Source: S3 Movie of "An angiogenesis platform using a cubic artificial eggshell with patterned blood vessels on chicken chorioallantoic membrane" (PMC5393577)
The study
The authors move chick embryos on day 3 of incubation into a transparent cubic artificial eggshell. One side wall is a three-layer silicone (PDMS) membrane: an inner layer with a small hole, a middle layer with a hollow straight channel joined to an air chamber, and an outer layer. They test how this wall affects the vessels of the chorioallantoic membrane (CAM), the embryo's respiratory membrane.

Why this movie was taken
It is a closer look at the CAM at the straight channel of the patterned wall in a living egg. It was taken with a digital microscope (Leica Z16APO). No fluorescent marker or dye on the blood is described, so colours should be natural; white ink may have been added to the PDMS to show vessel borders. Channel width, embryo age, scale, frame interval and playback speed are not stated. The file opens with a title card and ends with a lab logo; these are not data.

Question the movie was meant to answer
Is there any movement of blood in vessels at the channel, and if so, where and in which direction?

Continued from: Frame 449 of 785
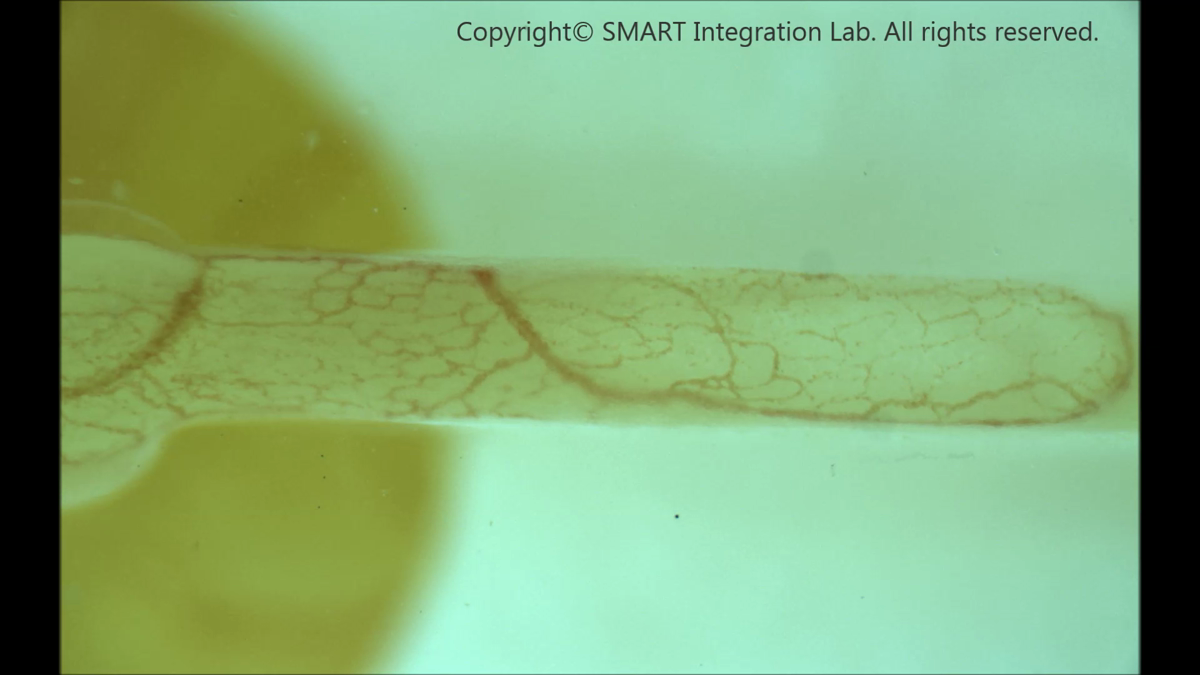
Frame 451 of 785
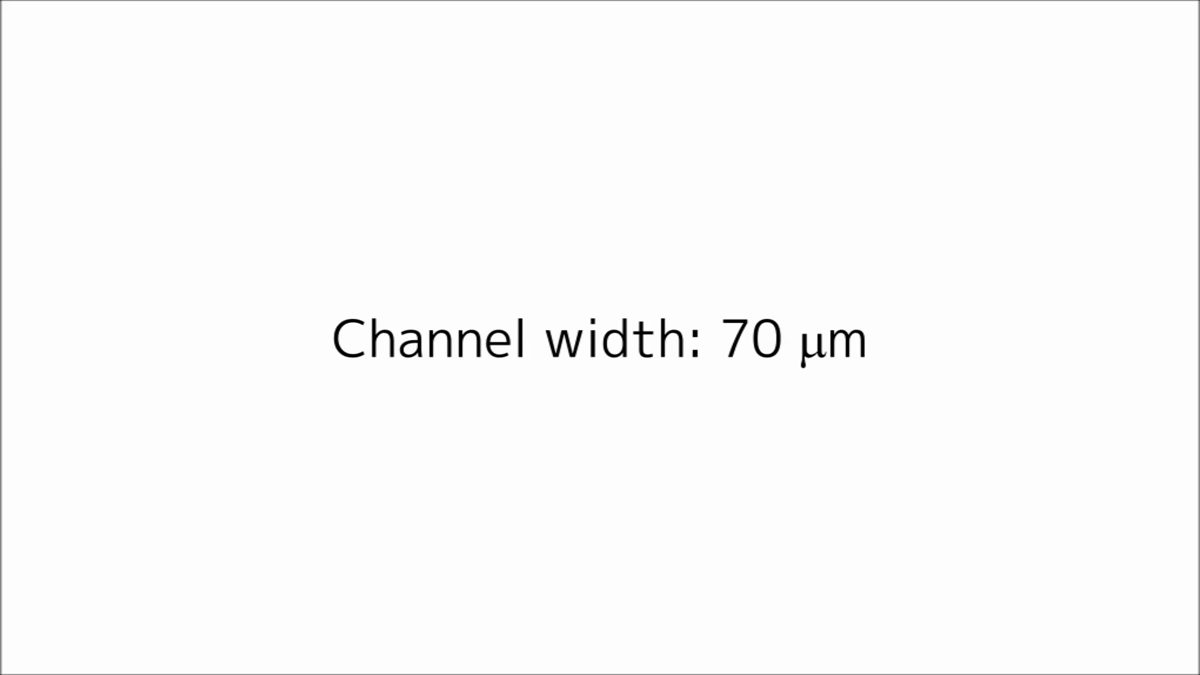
The CAM is out of view again, so this interval adds nothing about blood movement. The 500 µm clip has ended with a connected bed in which blood flows in steady directions, much of it collected by the slanting trunk. A new card announces a 70 µm channel, so the next tissue is a separate view, perhaps of another embryo, and not a later stage of the same vessels.

At this width, geometry matters more. Using my estimates from the wider channel, one trunk of about 45 µm would take up most of it, or three or four of the fine vessels could lie side by side. My earlier doubt about tight squeezing therefore applies only to the 500 µm channel; here the walls could plausibly force vessels to align, if the membrane enters at all. Alternatively, the membrane may lie across the opening, with its vessels crossing regardless of the channel. If the vessels are packed together, clumps of red cells may be harder to follow than in the open mesh.

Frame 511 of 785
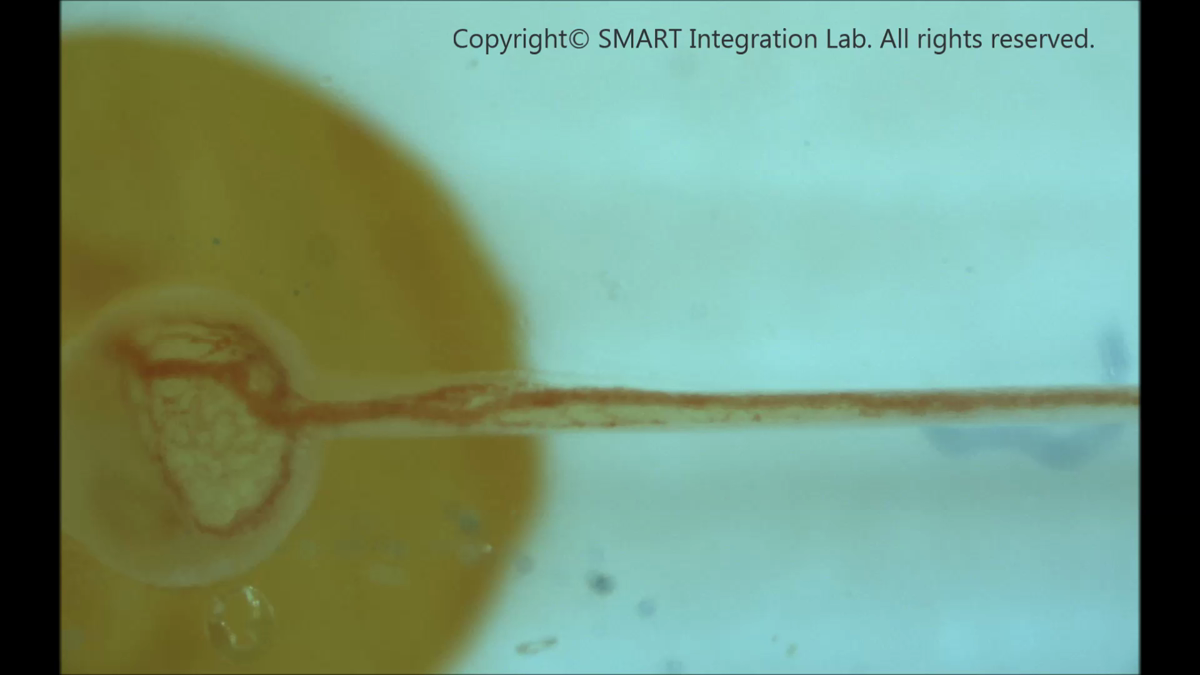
The CAM has apparently entered the 70 µm channel, its blood-filled vessels drawn into a bundle running lengthwise. This argues against my alternative that vessels would simply cross the opening. At the round opening from which the channel leads off, probably the hole in the wall's inner layer, vessels encircle a pale patch with a faint mesh, then converge at the channel mouth into one dark band. Scaled to 70 µm, this band is very roughly 25–40 µm wide and keeps to one side wall. Near the mouth it separates into strands around pale gaps, and thinner strands lie along the opposite wall, so it is probably several vessels pressed together. Confinement by the walls may align them, though oxygen from the channel could also guide their growth.

If the membrane ends blindly farther along, blood needs both a supply and a return path here, so adjacent strands could carry opposite flows. The converging pattern alone cannot separate supply from drainage, and this first view of these vessels shows no motion yet.

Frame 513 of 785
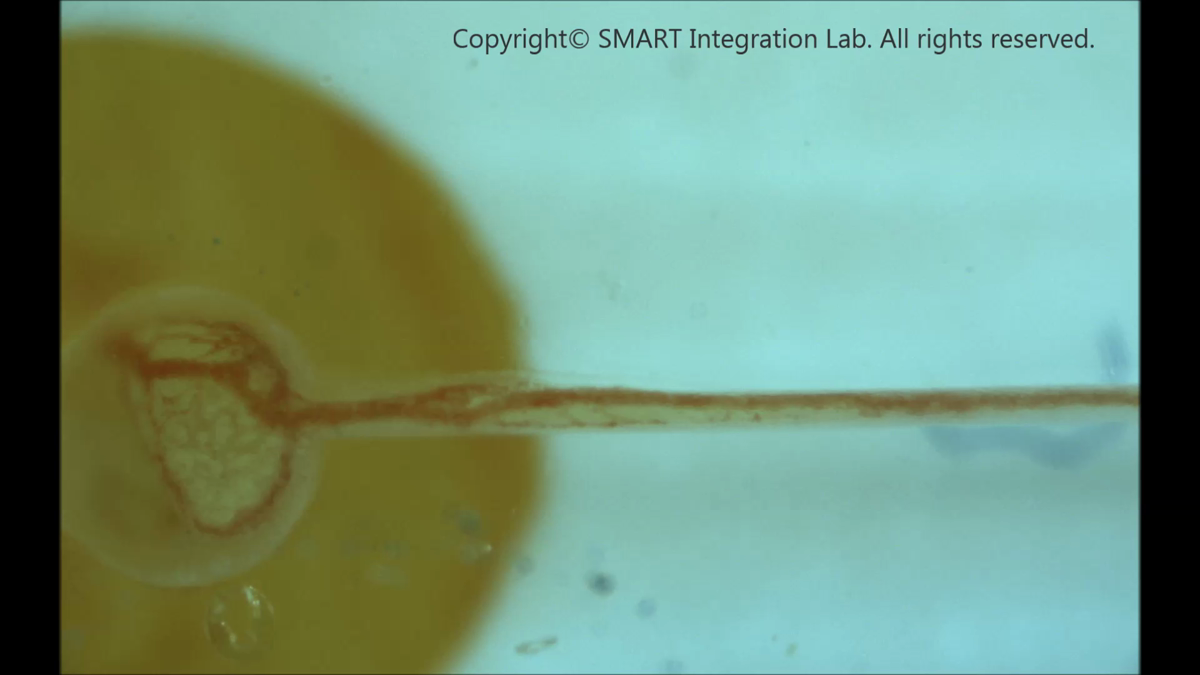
The CAM bundle shows only a hint of blood movement over these two frames: the band's texture shifts slightly toward the round opening, too little in one step to settle the direction. The band, the ring of vessels at the opening and the vessel bridging it all keep their course and calibre. They deepen together with the non-living wall around them, so this is a whole-picture change in contrast and not extra blood filling the vessels.

The clearer view does sharpen the anatomy. Inside the ring, thin lines enclose pale islands roughly 20–40 µm across, if the channel is 70 µm wide. These are probably fine vessels around avascular tissue, whose thin blood columns absorb little light, although folds in the membrane could look similar. If they are vessels, they would offer paths between the thicker ring segments, and blood could cross the patch as well as skirt it.

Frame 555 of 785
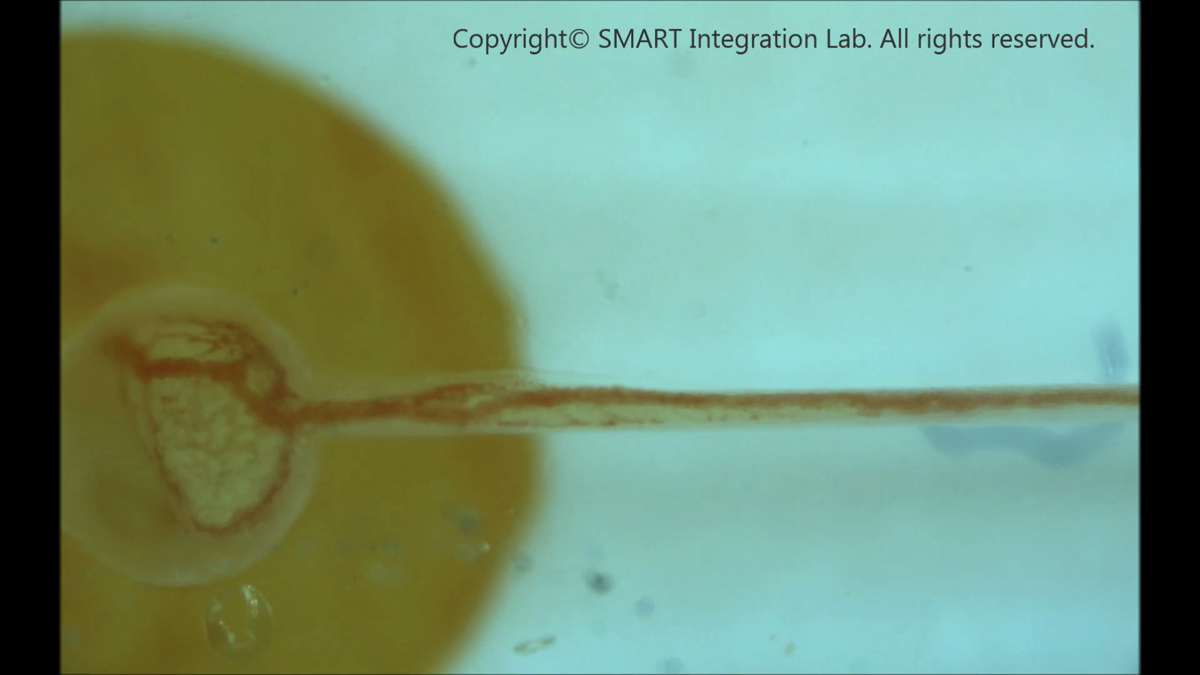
Blood in the CAM bundle streams toward the round opening, so the 70 µm channel is perfused. Clumps in the dense band move along it at about 3–6 µm per frame, slower near the mouth and faster farther in. The vessel bridging the ring carries blood onward in the same sense, away from the channel. In the stretch in view the band therefore works as an outflow path, and the bundle is probably dominated by draining vessels.

The thin strands along the opposite wall move the same way but much more slowly, under 1 µm per frame, and several small dark spots there hardly move. They are probably vessel bends, junctions or red cells passing slowly through poorly perfused side paths. This weakens my suggestion that neighbouring strands carry opposite flows, since no strand in view runs inward. The supply must come from beyond the visible stretch, from a deeper layer, or through a flow too fast or faint to follow here.

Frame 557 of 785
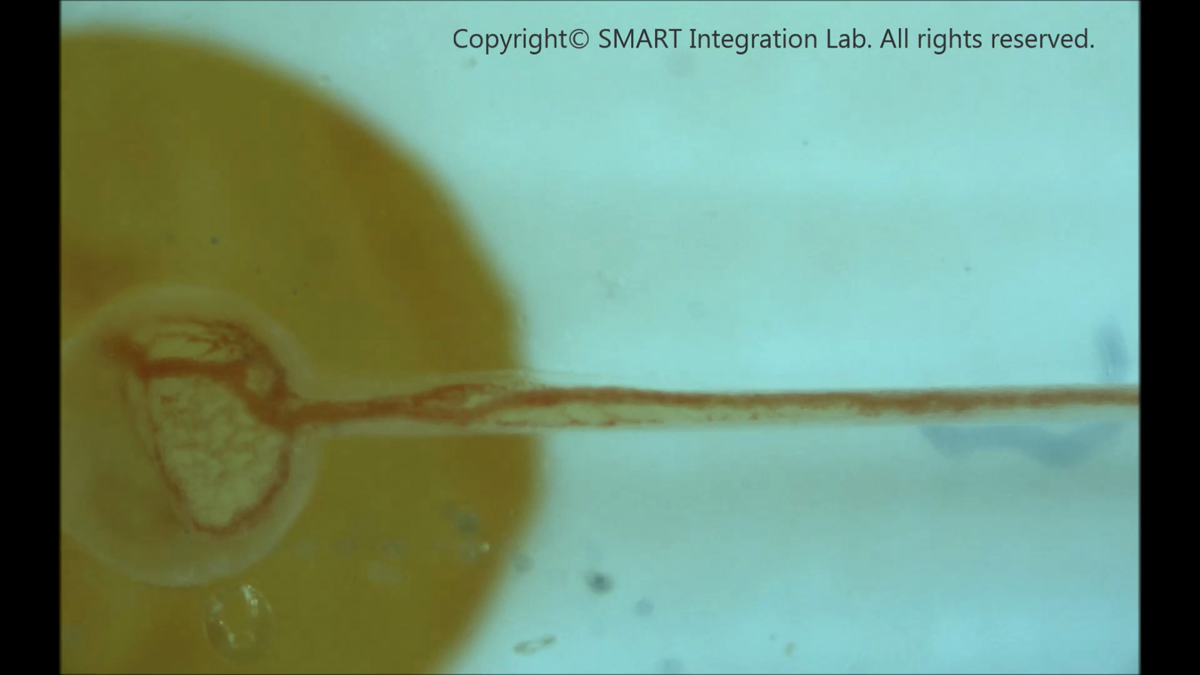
The CAM bundle keeps draining toward the opening over these two frames: the band's texture moves on by about 20 µm, the part near the mouth by about half as much, and the bridging vessel carries blood onward away from the channel. The larger shift in the band than at the mouth fits faster flow farther in.

The whole picture dims slightly, with the non-living wall altering too, so the smoother look of the band at this moment is not a change in its blood content. The strands splitting around pale gaps near the mouth and the small spots along the opposite wall all stay in place, so the vessels are stable while the blood in the main path moves through them.

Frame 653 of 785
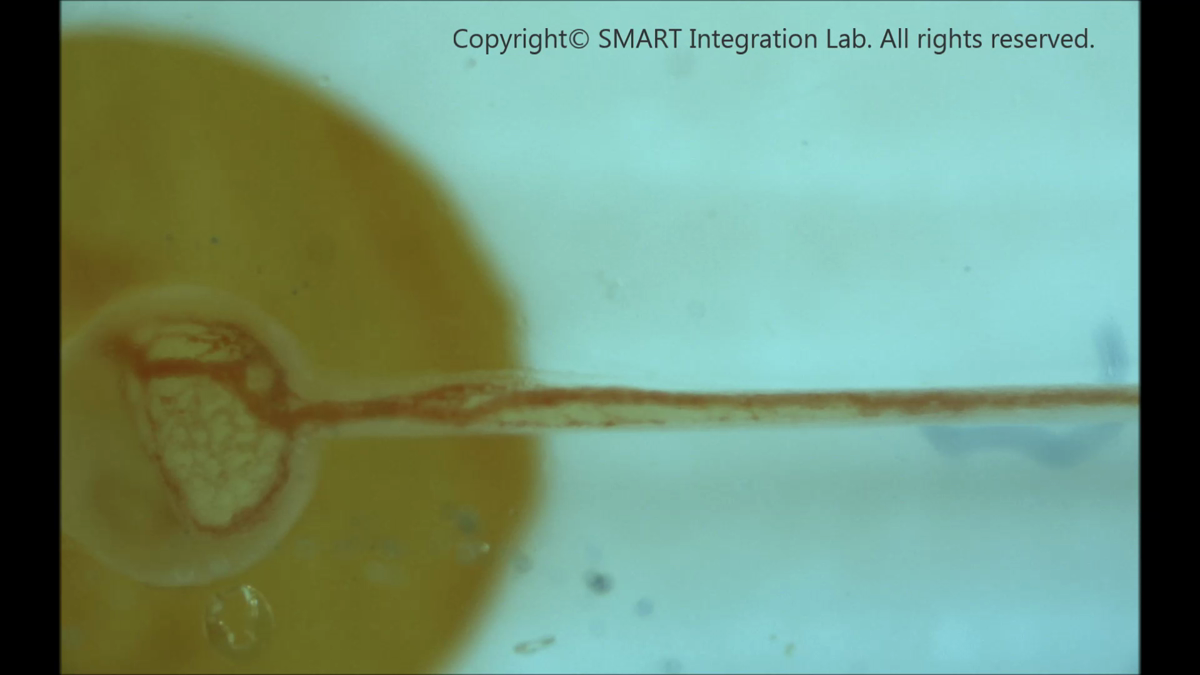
The CAM bundle keeps carrying blood steadily toward the opening through the same paths, with clumps moving along the dense band at about 3–6 µm per frame. The band holds its calibre and its split around pale gaps near the mouth. A darker stretch farther along stays where it was even as blood streams through it, so it is probably vessels overlapping or a thicker blood column, not a passing cluster. The ring neither fills nor drains, so blood entering and leaving it is balanced.

The fine mesh inside the ring now looks more like vessels than folds. Its thin lines enclose the same pale islands, and their darkness fluctuates along the lines more than in the islands or the non-living wall, as expected when red cells pass through narrow vessels. In other CAM, moving red cells trace capillaries in just this way (PMC6303259). The direction of flow through the mesh cannot be read.

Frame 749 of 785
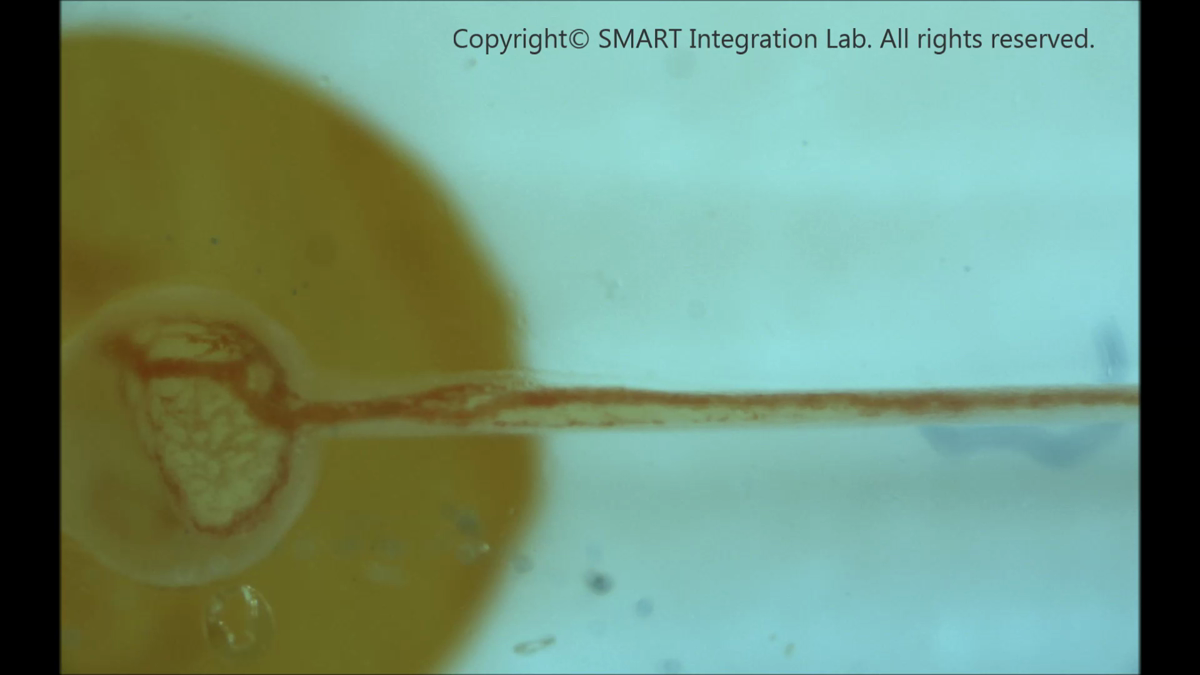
The CAM bundle goes on draining through the 70 µm channel, in vessels of steady calibre. Blood in the band still runs toward the round opening and on through the bridging vessel, and the strands near the mouth part around the same pale gaps. The ring neither fills nor drains, so this is a circulation in balance.

The band's speed may rise and fall by roughly 15% about every eight frames. That could be the heartbeat reaching these vessels, but it is faint, was not clear earlier in this view, and cannot be given a true rate without the playback speed.

The mesh inside the ring looks different: rounded pale islands give way to thinner, more branched lines. Vessels could not rebuild a network this quickly, so a change in image detail or a slight focus shift is likelier, and the mesh as fine vessels still stands.

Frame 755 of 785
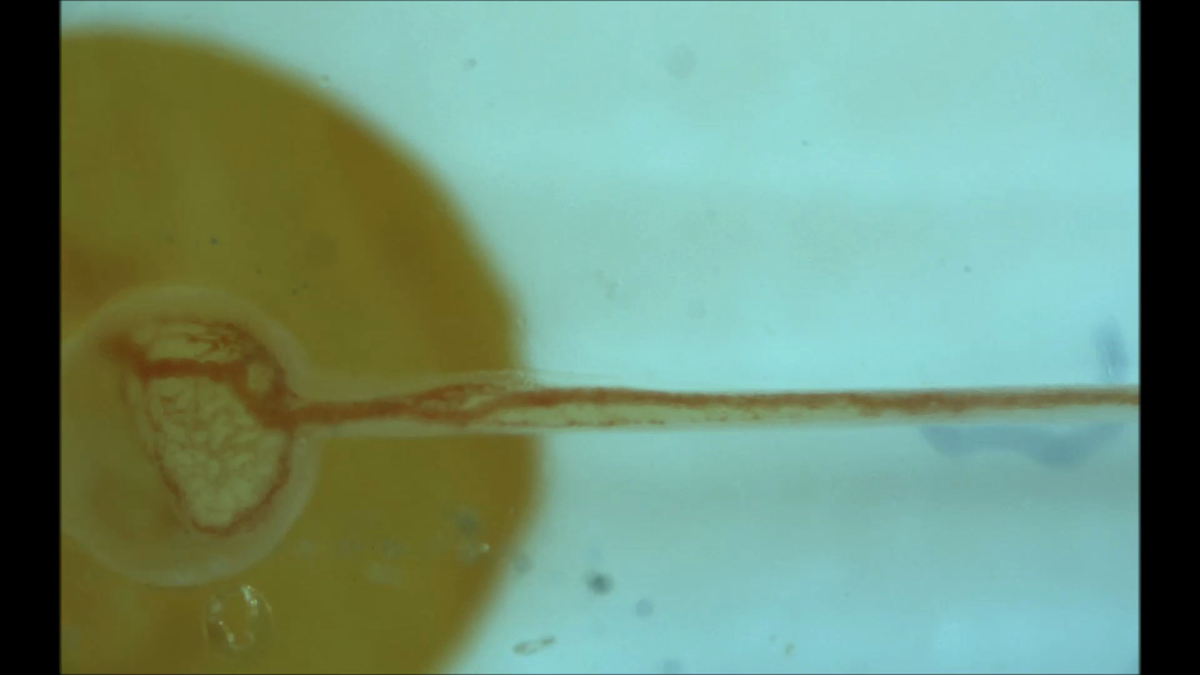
The CAM bundle does nothing new over these few frames: blood in the dense band keeps streaming toward the opening at the same pace, and the band keeps its course and calibre. Its darker stretch far from the mouth stays in place, with the same uneven edge, while blood moves through it. This again fits overlapping vessels or a locally thicker blood column better than a passing clump of red cells.

Texture sharpens in a single step along the band and within the ring together, which is restored picture detail and not blood arriving. Rounded pale islands also return inside the ring, so the thinner, branched pattern was probably the degraded view. The mesh is therefore stable, as expected of fine vessels.

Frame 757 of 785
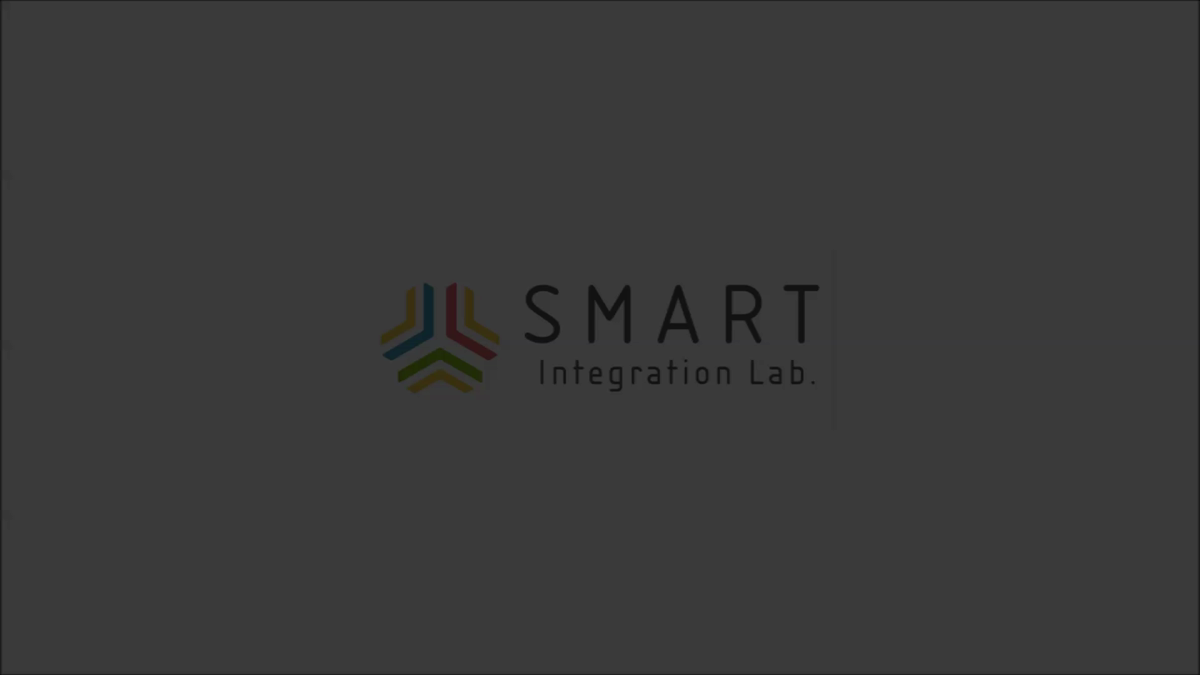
The CAM is out of view for good: the lab logo has replaced the 70 µm channel, and the record ends with blood still flowing and no visible change in the vessels.

Taken together, the two views show blood moving at both channels, in different patterns. In the 500 µm channel a branching bed spreads blood through fine vessels, and a slanting trunk collects much of it from both sides and from the tissue's front. In the 70 µm channel the vessels are packed into a lengthwise bundle whose blood runs toward the round opening. Wall confinement probably explains much of that difference, but with a single view of each, embryo age, local oxygen or the individual embryo could also contribute.

What remains open is how blood gets into the far ends. The trunk near the wide opening at 500 µm is a probable supply for nearby tissue only, and no inward flow was seen at 70 µm. A firm heartbeat rhythm was not shown either.

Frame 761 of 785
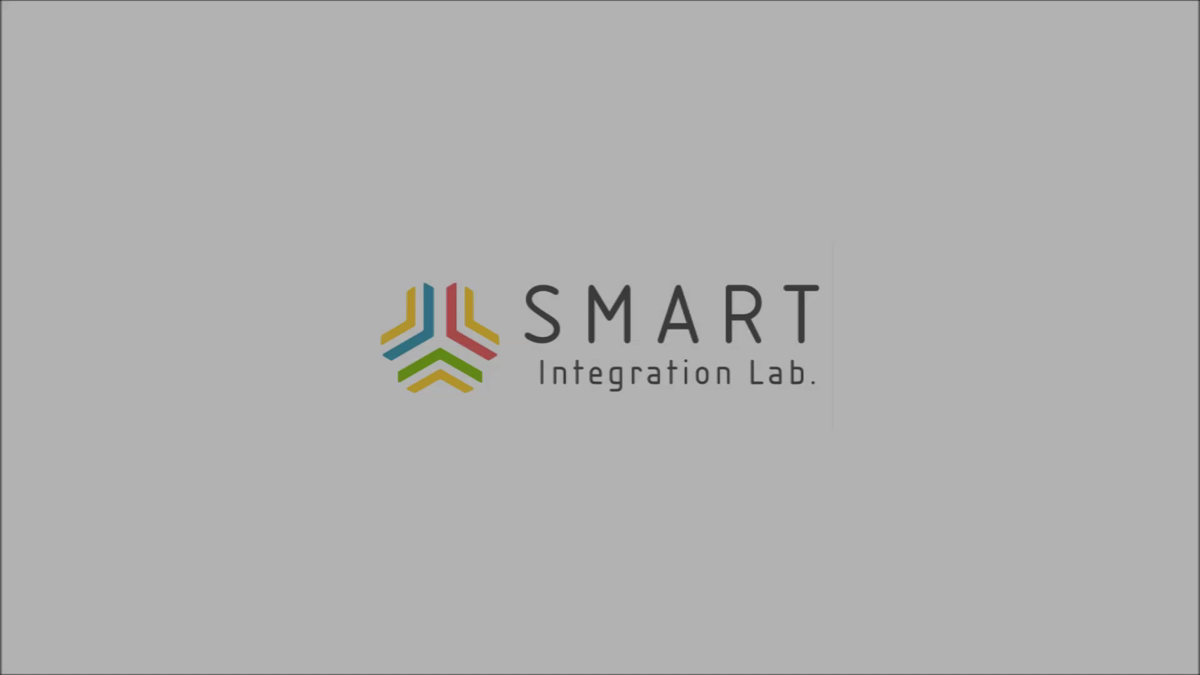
The CAM stays out of view while the lab logo brightens, so this interval adds nothing about its blood. The evidence remains two sets of connected vessels in which blood moves in steady directions.

These face-on views do not measure depth, but the CAM very probably lies inside the hollow and not just against it. In the 500 µm view its rounded edge stopped short while the channel's wall ran on, and in the same study's time-lapse movie of a patterned wall the membrane enters at the hole and advances along the channel with a rounded front. That matters for the cause, since walls can squeeze vessels into a bundle only if the tissue has entered. It makes wall confinement in the 70 µm channel more plausible, but oxygen reaching the tissue from the channel could still act as well, and neither was tested here.

